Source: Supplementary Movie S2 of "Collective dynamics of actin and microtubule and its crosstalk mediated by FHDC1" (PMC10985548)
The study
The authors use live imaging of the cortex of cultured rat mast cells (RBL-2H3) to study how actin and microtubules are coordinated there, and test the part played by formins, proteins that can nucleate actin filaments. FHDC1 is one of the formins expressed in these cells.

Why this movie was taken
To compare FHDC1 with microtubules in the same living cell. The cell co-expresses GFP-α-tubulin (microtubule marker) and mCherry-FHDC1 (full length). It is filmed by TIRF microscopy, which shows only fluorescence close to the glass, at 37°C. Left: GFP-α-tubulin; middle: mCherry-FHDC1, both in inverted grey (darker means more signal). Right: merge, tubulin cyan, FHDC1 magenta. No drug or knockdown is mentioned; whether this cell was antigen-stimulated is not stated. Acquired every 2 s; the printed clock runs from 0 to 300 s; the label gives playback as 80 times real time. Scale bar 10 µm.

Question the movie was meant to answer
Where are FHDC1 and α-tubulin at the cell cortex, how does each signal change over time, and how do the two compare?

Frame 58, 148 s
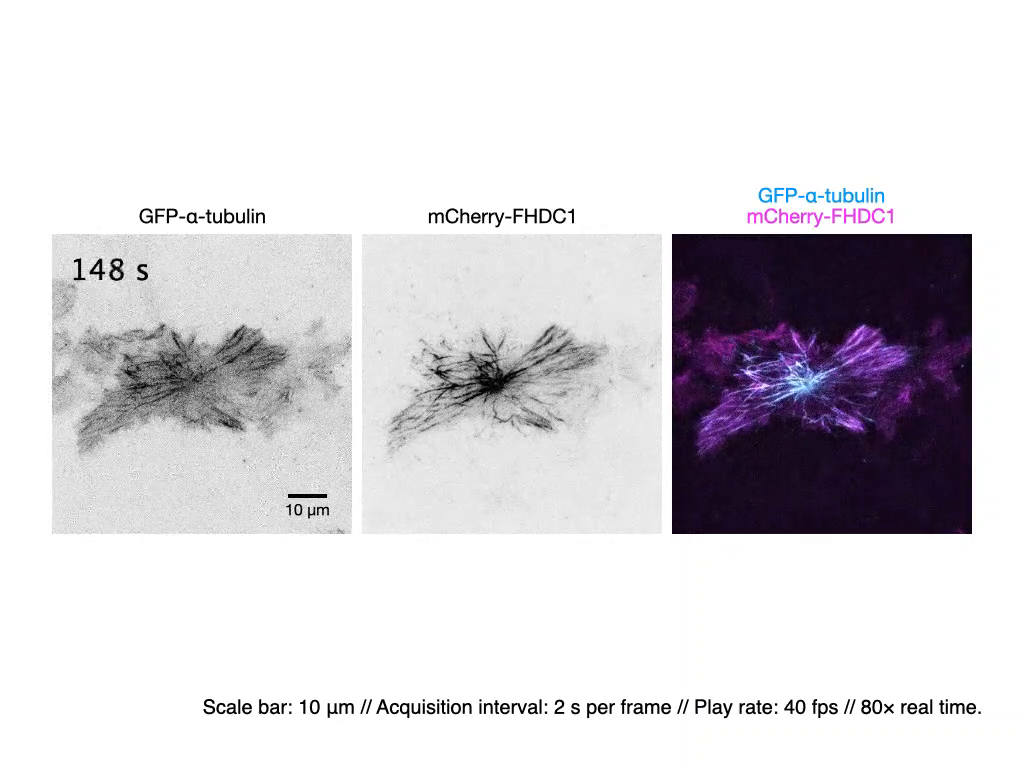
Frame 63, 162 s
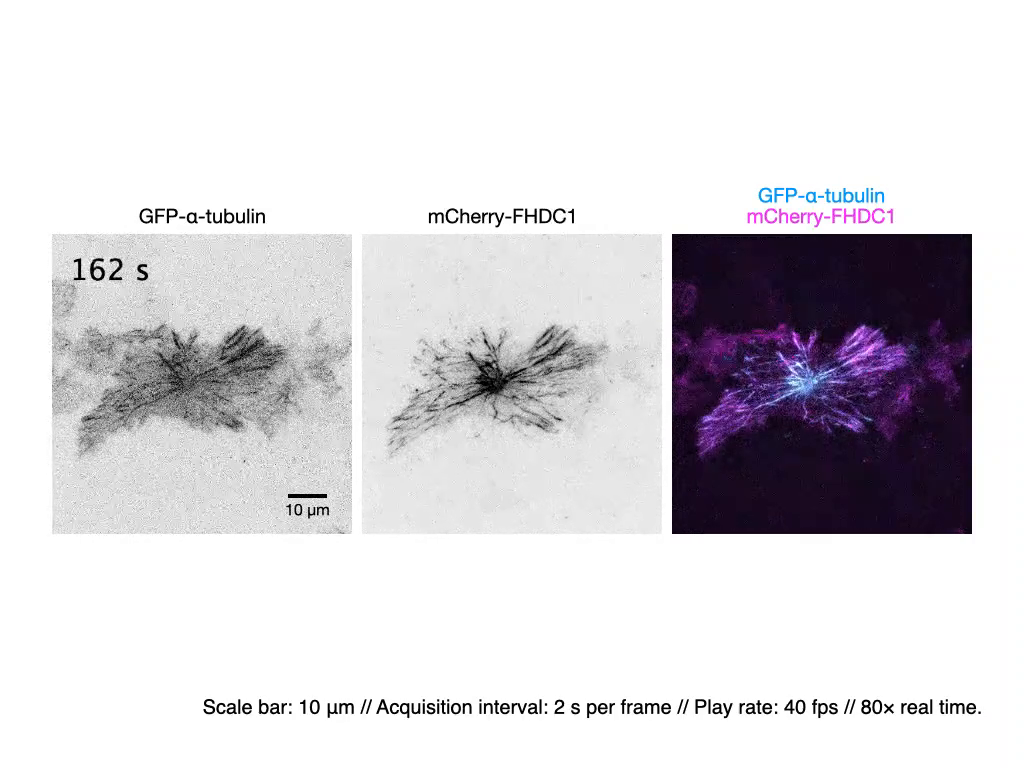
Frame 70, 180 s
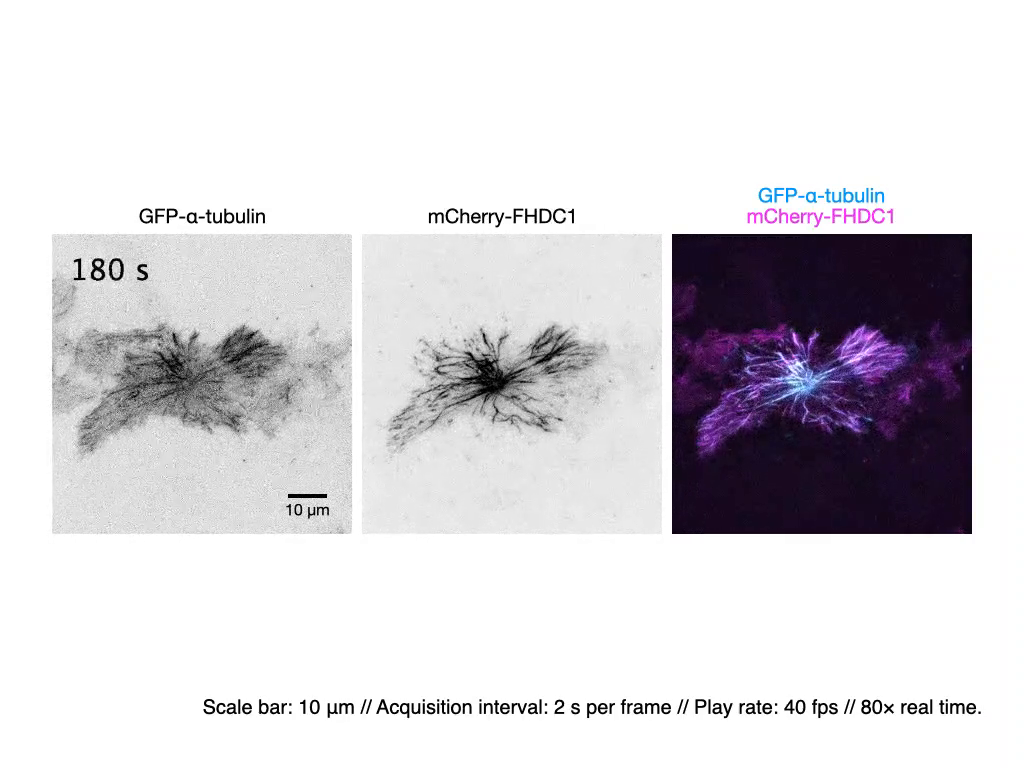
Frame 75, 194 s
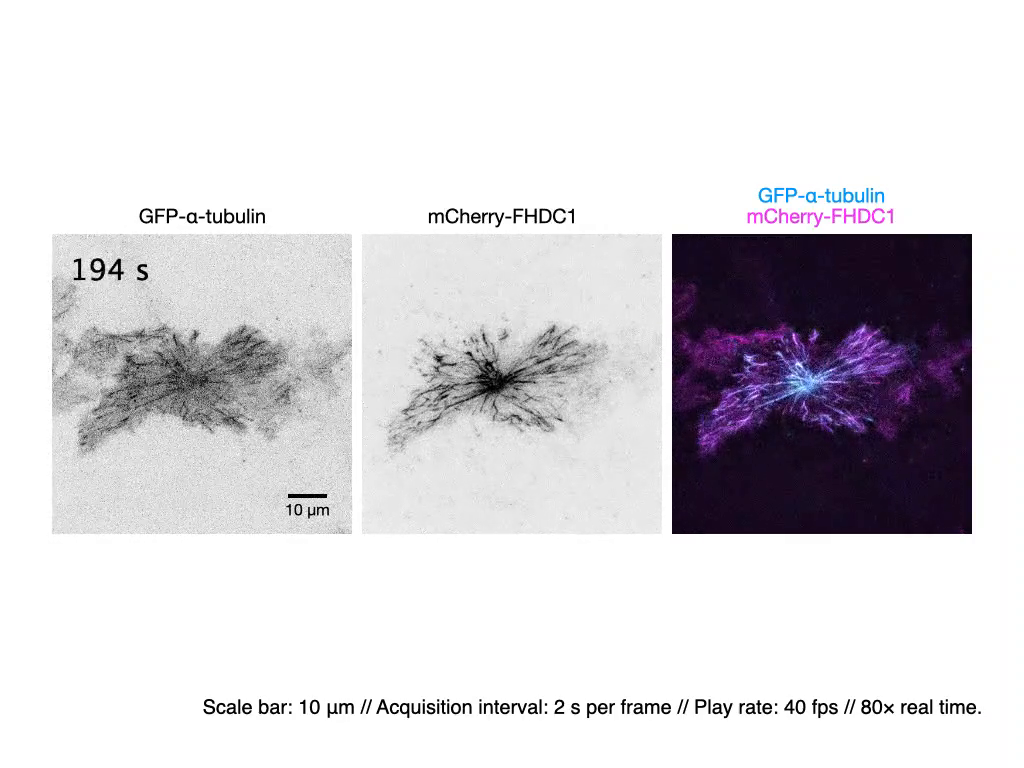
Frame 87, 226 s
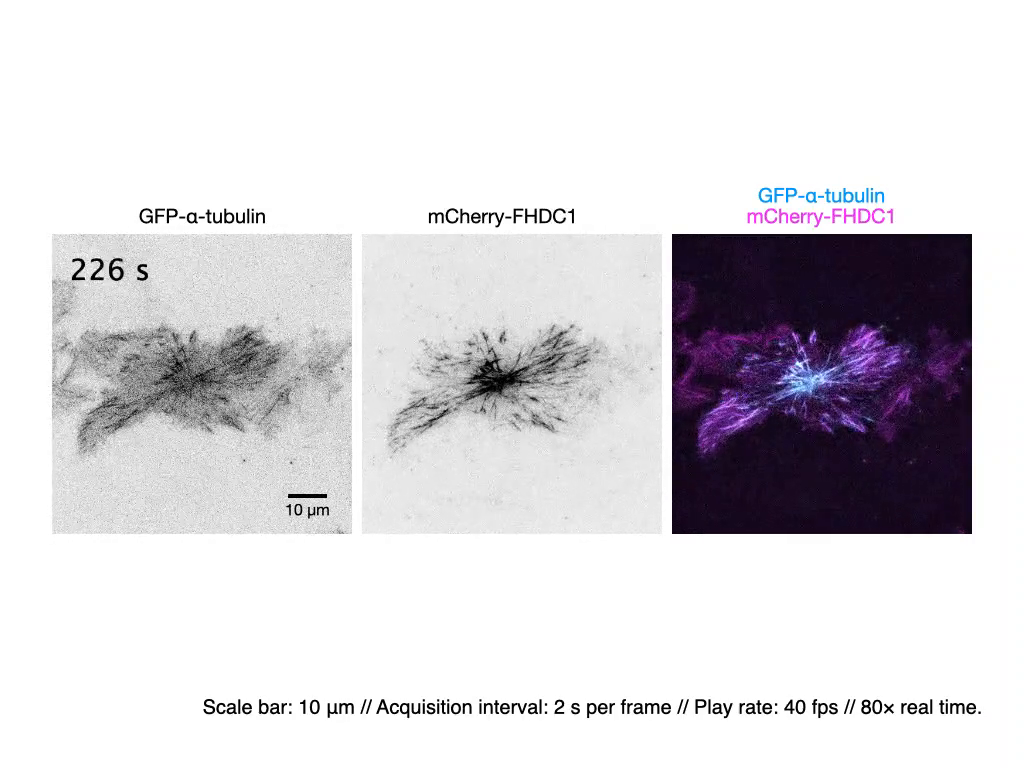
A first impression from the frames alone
Loss of cortical microtubule contact travels around the hub, with recovery behind it. My notes record weak contact starting on the upper side at about 154 s, reaching the lower lobe by about 170 s at roughly 0.8 µm/s, then recovering. A slower sweep follows at about 200-234 s. Both markers share it and the cell outline barely moves. RBL cells are known to carry cortical waves, and in two companion cells microtubule loss follows N-WASP, so a cortical actin wave clearing microtubules is a reasonable guess. Nothing here labels it. The event matters because it would make microtubule contact a patterned cortical output rather than random filament turnover.

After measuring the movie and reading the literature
Microtubule fading sweeps across the cell's left side
In this one mast cell, a patch where microtubules and FHDC1 fade from the glass surface moves about 10 µm along the left side in about 20 s and then refills, most likely an instance of the travelling microtubule/FHDC1 waves that the source paper already reports.

What this movie cannot test comes first: it carries no actin, N-WASP or membrane marker and no perturbation, so cause and membrane height are open for this cell.

One of the two claimed sweeps is real. When tubulin and FHDC1 are averaged in 10° sectors around the microtubule hub, a trough passes in order from the upper left (145°, about 155 s) to the lower left (205°, about 171 s). Depth reaches 15-18% in tubulin and 23-31% in FHDC1 along most of the path. In two dimensions it moves about 10.5 µm in 21 s: 0.5 µm/s by centroid, 0.7 µm/s by sector timing. It is the strongest diagonal trough in the movie, and surrogates with shuffled sector timing rarely match it (p about 0.01). Signal returns behind it. A probable compression refresh sits at frame 60, the quoted onset, but cannot make a local patch that keeps moving for 20 s.

Two parts are overstated. The trough crosses only about a sixth of the circle, largely straight, and the cell shows no net rotation. The 'second slow sweep' splits into two partial troughs.

In both companion movies with tubulin and N-WASP (2 of 2), tubulin is high before the local N-WASP peak and lowest about 5-7 s after it. An unlabelled cortical actin wave is therefore the likely partner here, although this cell lacks the single period of the paper's example. Lifting of the membrane may contribute: gaps between filaments dim too in S2, nearly as much as filaments in S3, and RBL waves carry a trailing height change. Against height as the main cause, S4's EB1 gap signal drops 4% while tubulin filaments drop 20%, and the authors show EB1-tagged ends shrinking.

The finding is already in the paper. The legend of this movie says α-tubulin waves overlap precisely with FHDC1 waves, and Figure 7 shows tubulin loss coinciding with N-WASP and in antiphase with actin. The first reader's causal arrow, actin clearing microtubules, is not the authors' proposal: they argue that microtubule shrinkage releases FHDC1, which nucleates actin, citing wave arrest by taxol; nocodazole had no effect. Only the path and speed of this single event go unreported, and they add little.

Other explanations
1. Ventral membrane lifting out of the TIRF field is the main cause (about 13%); as a contributor about 40%. For: in S2 the gaps between filaments also dim, tubulin 24-25% against 30-37% for filaments, FHDC1 25-48% against 37-57%; in S3 gap and filament losses are close (tubulin 11% and 13%, FHDC1 6% and 8%). A height wave, roughly 140 nm at most, trailing F-BAR protein by a few seconds is published in these cells (PMC5762918), which fits the +6 s tubulin minimum. Against: in S4 the EB1 gap signal, mostly soluble protein by inference, falls 4% while tubulin filaments fall 20%, but that is one movie. EB1-tagged ends retract (Fig 7I,J). A membrane marker did not oscillate like mDia3 waves, 12/12 cells (PMC11378572). No membrane marker in S2, so untested here.

2. Random filament turnover giving an apparent order (about 5%). Against: surrogate p about 0.01. The second sweep could be this.

3. Compression refresh or focus change (about 2%). A jump falls at frame 60, but the trough is local and moves for about 20 s while the upper right brightens.

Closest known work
Nearest, PMC10985548 (source, opened): same movie, same travelling tubulin/FHDC1 waves; it gives phase relations, not the hub-relative path or speed of this event, which is all that is left as new.
PMC5762918 (opened, passages only): RBL cortical protein waves at about 1 µm/s with membrane height trailing F-BAR protein by seconds; similar speed and same cell type. A search of it for 'microtubule' returned no passage.
PMC11378572 (opened, passages only): formin waves in RBL cells with a membrane-marker control; cites FHDC1 waves, no microtubule imaging in the passages read.
PMC4805541 (opening of abstract only, a check, not opened): actin waves that increase microtubule polymerization in neurites; opposite sign, different cells.

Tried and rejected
Net rotation around the hub: lagged correlations over all sectors centre on 0 ± 2 s. Clean second slow sweep: minima split into two times and centroids wander. Single period: power is broad, 30-150 s. Pure uniform TIRF dimming: tubulin gap losses are smaller than filament losses in S2, and in S4 the EB1 gap falls only 4%, but S3 losses are nearly equal and one S2 FHDC1 spot is equal, so a height contribution stays open. A check (first gap test) returned no output and was rerun in a lighter form as a check.

